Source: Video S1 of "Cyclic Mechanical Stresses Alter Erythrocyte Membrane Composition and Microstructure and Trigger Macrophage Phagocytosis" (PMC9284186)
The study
The authors build PDMS microfluidic devices with arrays of narrow microchannels that model the inter-endothelial slits of the spleen. They pass human red blood cells from healthy donors through them and examine the cells' mechanics, composition and interaction with macrophages.

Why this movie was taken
It belongs to the basic description of how single red blood cells move at one microchannel. It is a single-panel, greyscale view by inverted phase contrast microscopy, with no fluorescent marker. The slanted lines are the channel walls, which narrow to the constriction at the centre. Flow is driven by a peristaltic pump. The device is about 5 µm high, which orients the disc-shaped cells parallel to the top and bottom walls. Most experiments used constrictions 0.85 µm wide and 3 µm long, but the size for this movie is not stated. No drug treatment is mentioned. Crossing was generally filmed at 100 frames per second; the rate of this file is not stated and no clock is printed. Scale bar 10 µm.

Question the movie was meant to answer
How do the shape and orientation of a red blood cell behave as it meets the narrow constriction?

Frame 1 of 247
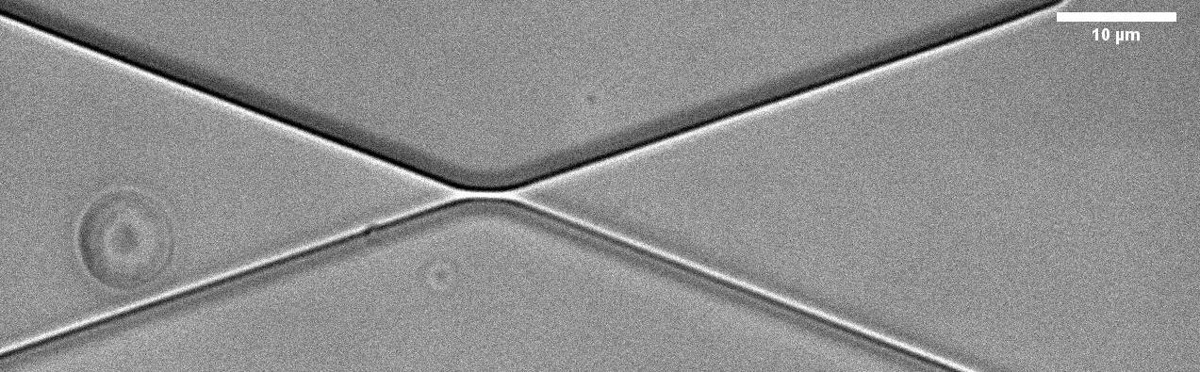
A single human red blood cell sits in the wide funnel on one side of a slit far narrower than itself, still undeformed. Its outline is nearly circular, about 8 µm across, with concentric rings around a distinct centre, as expected of a biconcave disc seen face-on. The roughly 5 µm ceiling is lower than the cell's diameter, so it favours this flat orientation.

The mature cell has no nucleus or organelles. A lipid bilayer tethered to an elastic spectrin network encloses a viscous haemoglobin solution. From other work, the membrane shears and bends easily but resists area expansion, and water leaves too slowly for volume to change much in a brief passage. Its deformability therefore depends on having more membrane than its volume needs. In the spleen, inter-endothelial slits test this reserve, and stiff or spherical cells tend to be retained and cleared by macrophages.

Here the PDMS walls converge on a gap of roughly a micrometre, imitating such a slit. Lying flat, the disc presents its full diameter to the gap, so it must fold, elongate or turn on edge to pass. The other funnel is empty. A single frame cannot show motion, but pumped flow will probably carry the cell to the constriction.

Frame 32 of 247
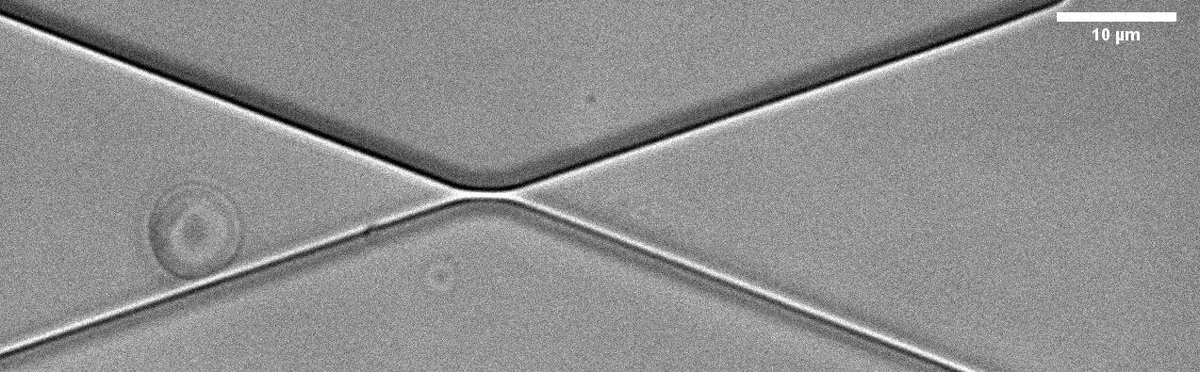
The pumped flow is carrying the red cell toward the slit, confirming the direction guessed earlier. The cell has advanced about 6 µm at a fairly even pace, with its leading edge still nearly 20 µm from the constriction. A mature red cell has no motility machinery, so this is passive transport.

The disc stays face-on and almost circular, so the flow here is too gentle to stretch its spectrin-supported membrane visibly. The funnel is still about twice the cell's width, leaving it room to travel undeformed. Its rim has come up against one side wall, or nearly so, because the wall converges across its path. Yet the cell neither flattens nor stalls there, which argues against firm adhesion; a thin fluid film probably lets it slide past.

The dark crescent along its trailing rim has softened, possibly a slight change in tilt, though a small change in height or focus could look the same. Rolling in the plane cannot be judged on such a symmetrical cell.

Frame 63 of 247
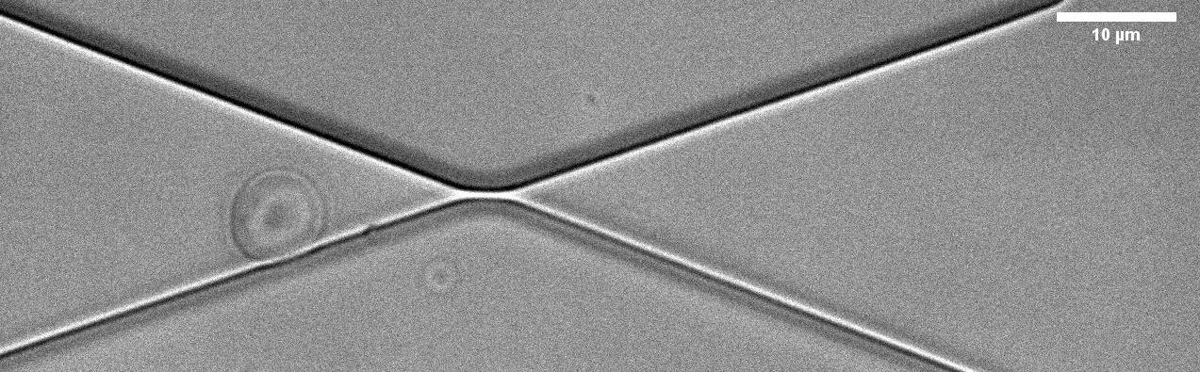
The red cell is being pressed against one funnel wall as the flow carries it on, and it is starting to yield there. It advanced about 7 µm at a nearly even pace, so its leading edge is now about 11 µm from the slit. Its path rises less steeply than the wall, bringing its centre closer, and the rim on that side now looks blunted while the rest stays round. The wall's bright edge hides part of the contact and may exaggerate this.

Such local bending is probably cheap for a cell with spare membrane and a flexible spectrin network. Continued sliding again argues against firm adhesion. Fluid should speed up as the funnel narrows, yet the cell gained little speed, possibly because of drag at the wall.

The disc remains face-on, its central dimple still visible, with no clear turning or folding. The funnel ahead is now little wider than the cell, so contact with both walls is probably near.

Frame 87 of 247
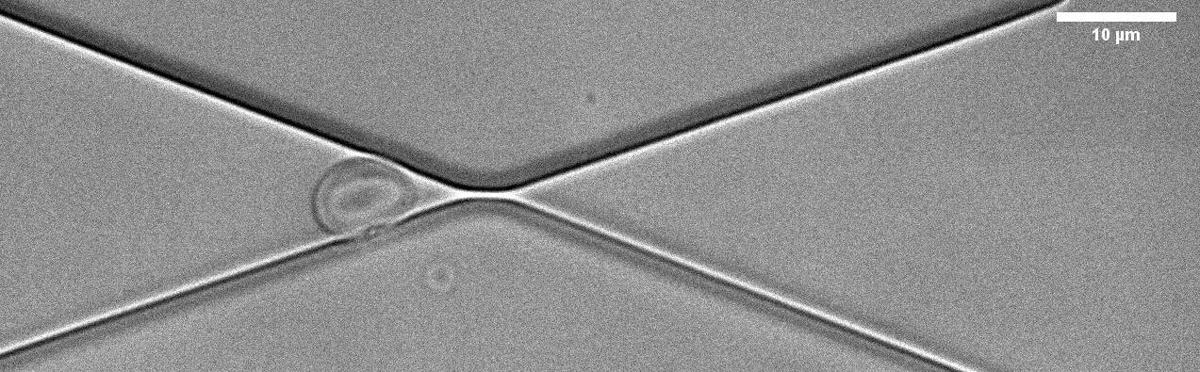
The red cell has reached both funnel walls and is being moulded into a wedge pointing at the slit. Its central dimple is now an oval along the direction of travel, so the deformation involves the whole disc and not just the rim. This stretching started while only one wall was touched: the dimple was already drawn out roughly parallel to that wall about 15 frames before contact with the second wall, which begins only a few frames before this one. Drag along the first wall and the converging flow probably began the shear, and the second wall now adds to it.

The cell is about 8.7 µm long and 6.5 µm across, its front tapered and its rear still rounded. The spectrin network is probably extending along the flow and narrowing across it, while membrane area and volume stay nearly constant. Some thickening into the chamber's height is possible but unseen here.

The front, now about 3 µm from the slit, sped up in the second half of the interval while the rear advanced more steadily. Two-sided contact has not yet stalled the cell. As it plugs the funnel, the pressure difference across it probably rises. The visible dimple argues against turning on edge; no fold is clear.

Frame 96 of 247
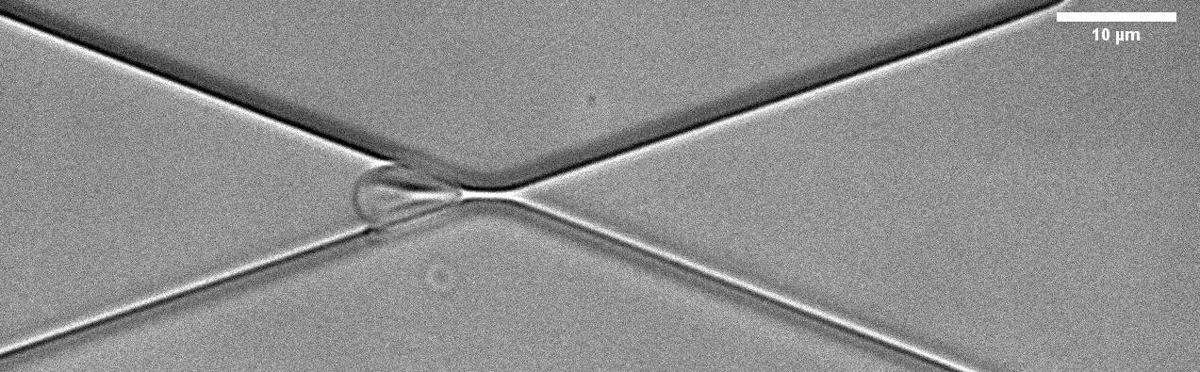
The red cell's tip has reached the mouth of the slit, and the disc now appears to be folding lengthwise. Its round dimple region has narrowed to a wedge, first flanked by dark streaks along the direction of travel and then crossed by a bright central strip converging on the tip. These are probably creases or raised rims as the walls squeeze the disc from both sides, though phase contrast near the walls could exaggerate them.

The cell has narrowed to about 5.3 µm while lengthening only slightly, to about 9 µm. Its visible area has therefore shrunk, suggesting that membrane and haemoglobin solution are shifting into the chamber's height through folding or thickening; spare membrane would allow this without stretching. The broad, rounded rear argues against a full turn on edge, but partial tilt remains possible.

Front and rear both sped up in the last third, so plugging the funnel has not stalled the cell. Pressure probably drives it against wall drag.

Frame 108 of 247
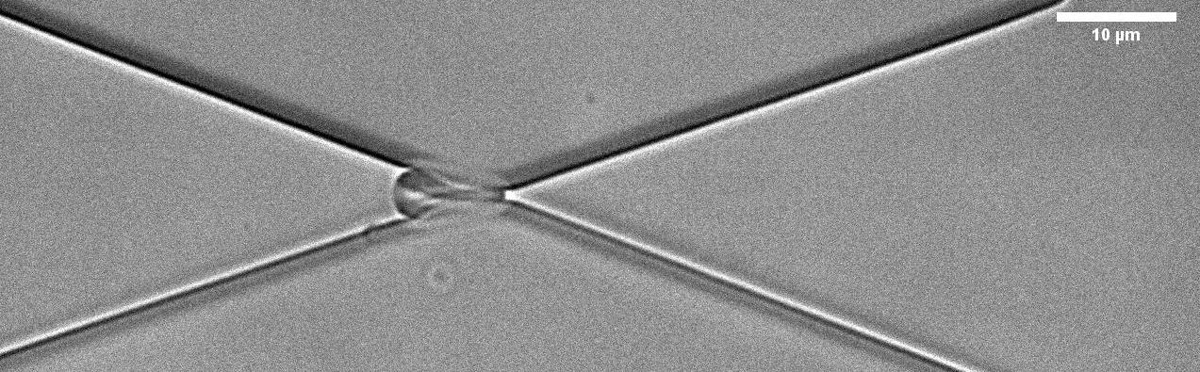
The red cell is entering the slit by feeding a thin front portion into it while the bulk of the cell waits behind in the funnel. The tip has advanced about 3.6 µm, from the slit's mouth almost to its far end, and the cell body now fills the gap. The rear advanced nearly as far, so length rose only slightly, to a little over 9 µm, while rear width fell from about 5.3 to 4 µm.

Front and rear both slowed by roughly 40% in the second half. Resistance is probably rising as more membrane slides close to the walls and the wider body must bend, shear and push its viscous haemoglobin forward.

Streaks now run lengthwise into the slit, supporting folding, though wall-edge optics blur them. The rounded rear has darkened markedly; in phase contrast this suggests haemoglobin solution thickening there, filling more of the chamber's height. The bulky rear still argues against a whole-cell turn on edge.

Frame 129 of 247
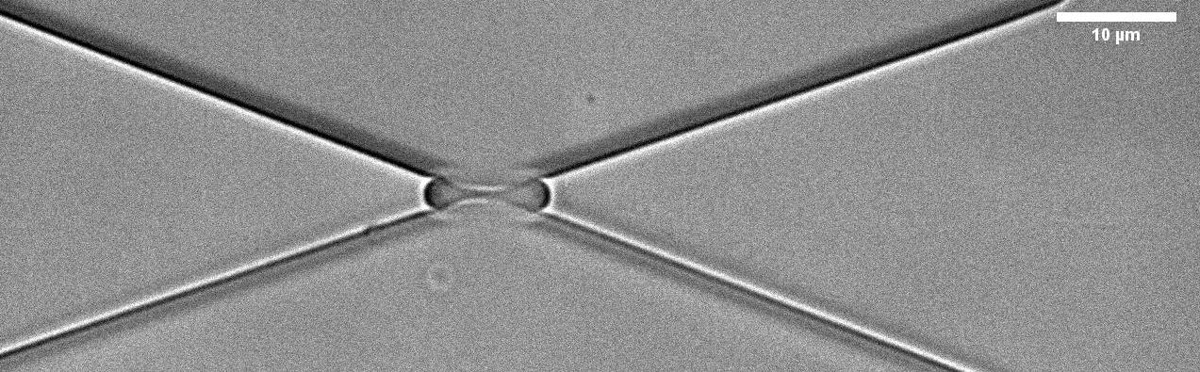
The red cell is now straddling the slit as a dumbbell, transferring its contents through a neck about 1 µm wide. A front lobe has emerged and swelled to nearly 3 µm across while the rear lobe shrank from about 4 to 3 µm, so haemoglobin solution and membrane are evidently moving through together. The cell has lengthened to just over 10 µm, because its front advanced faster than its rear.

Both ends were slowest soon after the tip emerged, falling to roughly a third of their entry speed for about five frames, then sped up again without a full stop. Early on, the pressure probably had to force a broad rear into the slit and a tightly curved tip out; as the front lobe widens, that opposition should fall.

The lengthwise streaks faded early and both lobes now look smooth. The cell has probably filled out in height there, using up spare membrane. A fold is therefore no longer visible in the lobes, but the neck is too narrow to show whether one persists inside it. Both lobes keep sharp outlines, with no sign of rupture. The cell is symmetrically pinched, and no whole-cell rotation is visible.

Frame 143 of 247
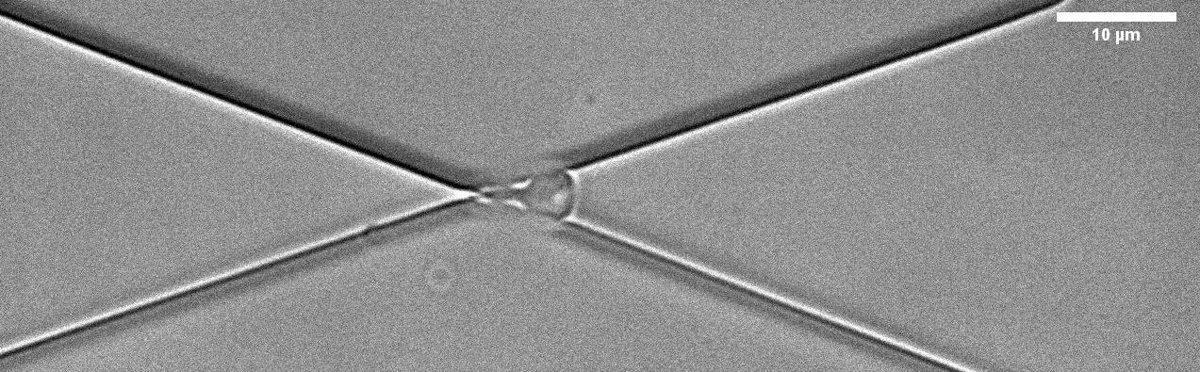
The red cell has now moved most of its contents through the slit. Its rear lobe has emptied from about 3 µm wide to a narrow tail just inside the upstream mouth, while the front lobe has widened to about 4 µm between the diverging walls. The cell has shortened from just over 10 to a little over 8 µm because the rear sped up strongly toward the end while the front advanced slowly. Geometry may explain much of this: if haemoglobin solution flows through at a similar rate, a tapering rear must advance faster than a broadening front. Recoil of the sheared spectrin network could add to it.

The leading edge has become flatter, and its dark rim has faded. A bright patch then appears inside the front lobe, close behind that edge. Together these suggest the lobe is spreading and thinning, with a shallow fold or indentation forming near its front; a focus change could look similar. Bright streaks flank the thin tail along both walls, so its membrane may be creased there, though wall-edge optics blur it. The cell remains aligned with the slit, with no visible turn, tear or shed fragment.

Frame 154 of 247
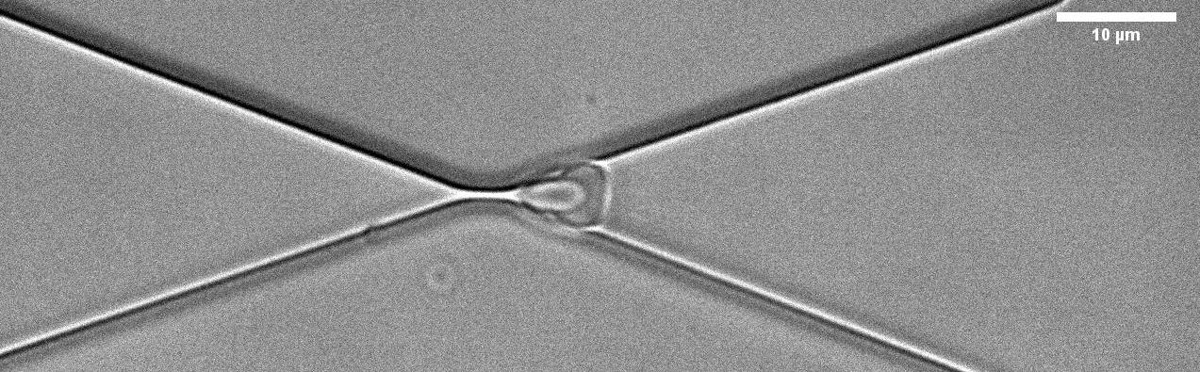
The red cell has freed its tail from the slit, completing the passage, and its central region is opening out behind a broadening front. The thin tail splits into two arms that hug the walls, and a bright tongue lengthens abruptly between them midway through the interval, then widens to a teardrop with a background-grey core. This is probably the disc's thin centre reappearing as the squeezed sides spread apart, either as a crease unfolding or as a dimple re-forming. Fluid pushing the flexible rear inward into a cup could look similar at this stage.

The front barely advanced until the tail was leaving the slit, then moved more than twice as fast, gaining nearly 3 µm overall while the leading part widened from about 4 to 5.4 µm. That timing suggests slit resistance had been holding the cell back. Elastic recoil may aid the widening.

The bright patch near the front moved forward and merged with the leading edge, as a transient frontal fold or indentation flattening out would. The cell is not yet a disc, and there is no visible rupture.

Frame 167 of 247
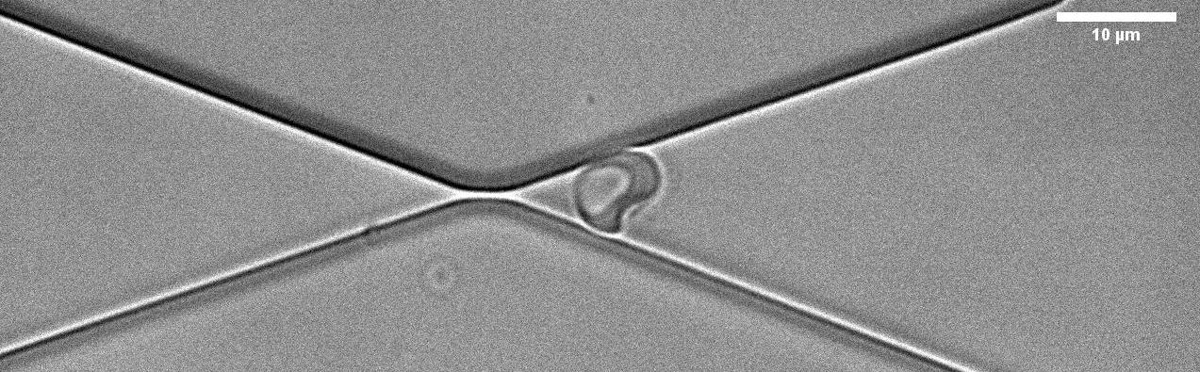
The red cell is springing back toward a disc, but its front is buckling on one side. As flow carries it at a fairly even pace about 4 µm farther out, it widens from under 6 to about 7 µm while staying a little over 7 µm long. A dark rim closes behind the bright-bordered central region, which rounds from a teardrop to near-circular before skewing again. A rim all the way round marks this region as most likely a recovering dimple in the cell's face, although a parachute-like cup tilted toward the viewer could look similar.

The nearly flat leading edge develops a deepening notch, separating a broad leading lobe from a narrower one that lags against the opposite wall. Unequal wall drag probably shears the cell, while relaxing membrane folds inward. In-plane rotation could contribute, but is uncertain. Elastic recoil of the spectrin network probably drives the widening, yet shape recovery remains incomplete; the outline shows no rupture.

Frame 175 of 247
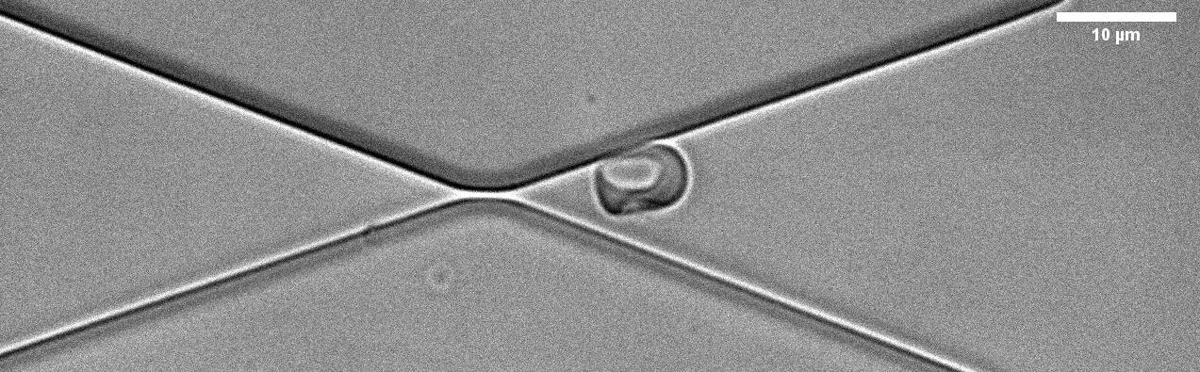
The red cell has let go of one funnel wall, and the buckle it acquired there is smoothing out. The lagging lobe lifts off early in the interval and then moves about 1.5 µm from the wall with almost no forward travel, while the leading edge advances steadily by over 2 µm. The notch's open mouth fills in, leaving a bright crease inside a nearly continuous margin. Losing contact on that side probably lets spectrin elasticity and membrane bending stiffness undo the fold, which supports wall drag as a contributor to the notch.

The dimple lengthens into an oval and its axis swings toward the flow direction as the lagging lobe shifts rearward. Together these changes now favour some in-plane rotation, although uneven shear recovery could contribute.

The cell stays against the opposite wall, now about 8 µm long but only 6 µm across. Freed from confinement on one side, it is still not a symmetrical disc, so recovery trails behind exit from the slit. The open dimple argues against an edge-on turn.

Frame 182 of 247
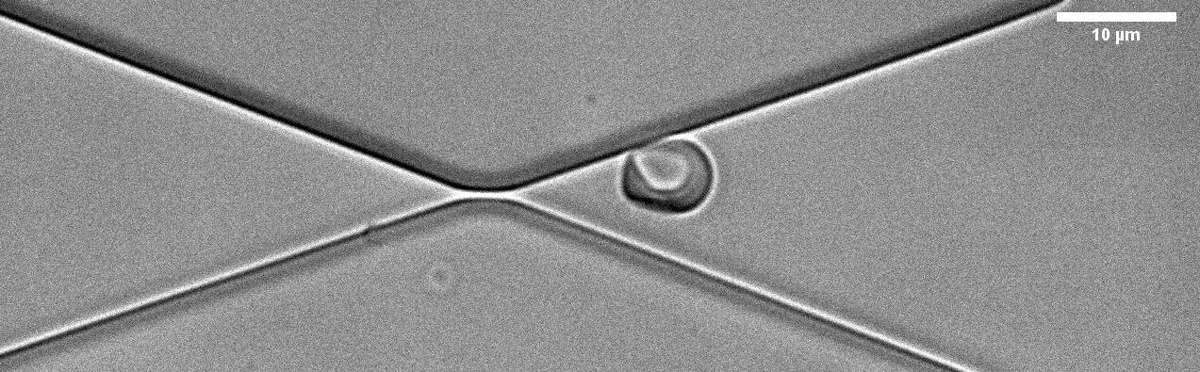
The red cell has erased its buckle, and rebuilding a continuous rim brings it closer to a disc. The bright crease shrinks early and is gone by mid-interval. A smooth, dark margin then replaces it along the free side, where haemoglobin solution is probably refilling the rim as the membrane unfolds. Such a reversible fold fits elastic recovery of the bilayer and spectrin network, with no sign of a lasting crease or rupture.

The dimple broadens from a flat oval to a teardrop whose tail points toward the rear wall contact, and the rear free-side corner rounds off as it lags. This resembles continued in-plane turning. However, drag at the touching wall should turn the cell the opposite way, so I now give uneven shape recovery more weight than my last note did.

Flow carries the cell steadily about 2 µm along the wall. It remains under 8 µm long and just over 6 µm across, face-on but still asymmetric.

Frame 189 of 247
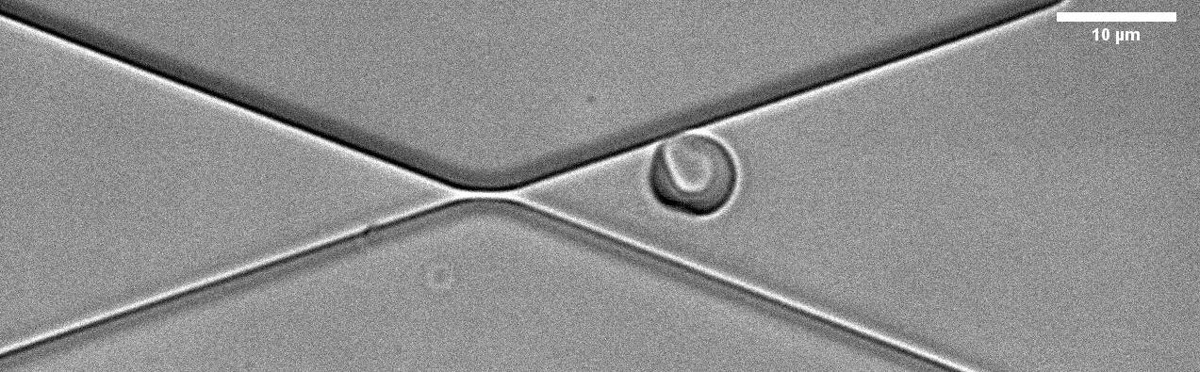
The red cell is rounding up: as it relaxes across the flow, its outline becomes nearly circular for the first time since the passage. It has shortened from about 7.6 to 7.2 µm while widening gradually from about 6.4 to 7.3 µm, because the free side spreads away from the wall and the rear catches up slightly with the front. The spectrin network is probably releasing its remaining in-plane shear, a slower step than erasing the sharp buckle. The cell is still a little smaller than its roughly 8 µm upstream diameter, so some material may remain displaced into thickness.

The rear free-side margin keeps a shallow flat that softens, and the dimple remains off-centre, its tail at the wall contact and its axis swinging farther across the flow. This swing again opposes the turning expected from wall drag, so uneven recovery remains likelier than rolling, although both could contribute. Flow carries the cell steadily just over 2 µm along the wall, without sticking.

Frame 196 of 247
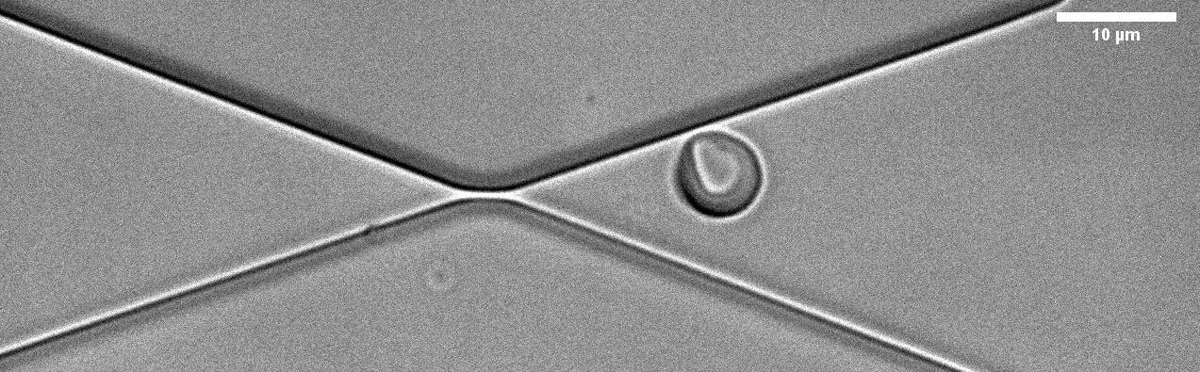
The red cell has almost recovered its disc outline, but its interior is still catching up and turning. Early in the interval the flat on the rear free-side margin fades, its dense dark patch giving way to an even, curved rim by about mid-interval. The cell widens slightly across the flow, ending nearly circular at just over 7 µm. Haemoglobin solution is probably redistributing around the rim as the spectrin network releases its last in-plane shear.

The dimple remains a teardrop set off-centre, its tail toward the wall and the far-side rim broad and dark. Uneven thickness or slight tilt could explain this, so a round outline alone does not show full biconcave recovery. The whole pattern, dimple and rim together, swings a further 14° or so, with the wall-side end of the dimple moving forward. Drag at the nearby wall should instead hold that end back, so this is unlikely to be simple rolling along the wall; continued unshearing of the cell or a changing tilt could produce it.

Flow carries the cell evenly just over 2 µm. The wall now diverges faster than the cell follows, and a distinct rim emerges on that side, suggesting the contact is loosening, though bright edge halos hide any narrow gap.

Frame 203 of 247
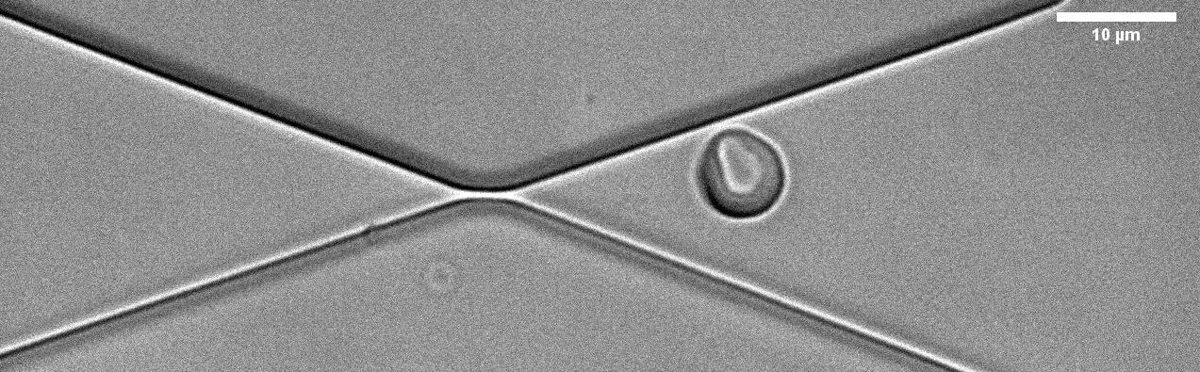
The red cell has not simply settled into a round disc. It is making a small secondary adjustment as its wall contact weakens. From about mid-interval its front wall-side margin loses curvature and becomes a shallow flat, leaving the cell slightly egg-shaped and narrower toward the wall, though still spreading, to about 7.5 µm. Its centre now travels almost straight downstream while the wall diverges, yet the wall-side rim still nearly reaches it. Weak drag in the thin fluid film may be drawing that end out, or uneven release of membrane bending and spectrin shear may be shaping it; merged bright halos could exaggerate the taper.

The dimple remains an open, off-centre teardrop, so biconcave recovery is incomplete. Its axis keeps swinging the same way, by roughly 7–10°, the wall-side end moving forward, but only about half as far as in the previous interval. A slowing turn in this sense fits the tail of shape recovery better than rolling driven by the wall. Flow carries the cell evenly about 1.9 µm, arguing against firm adhesion.

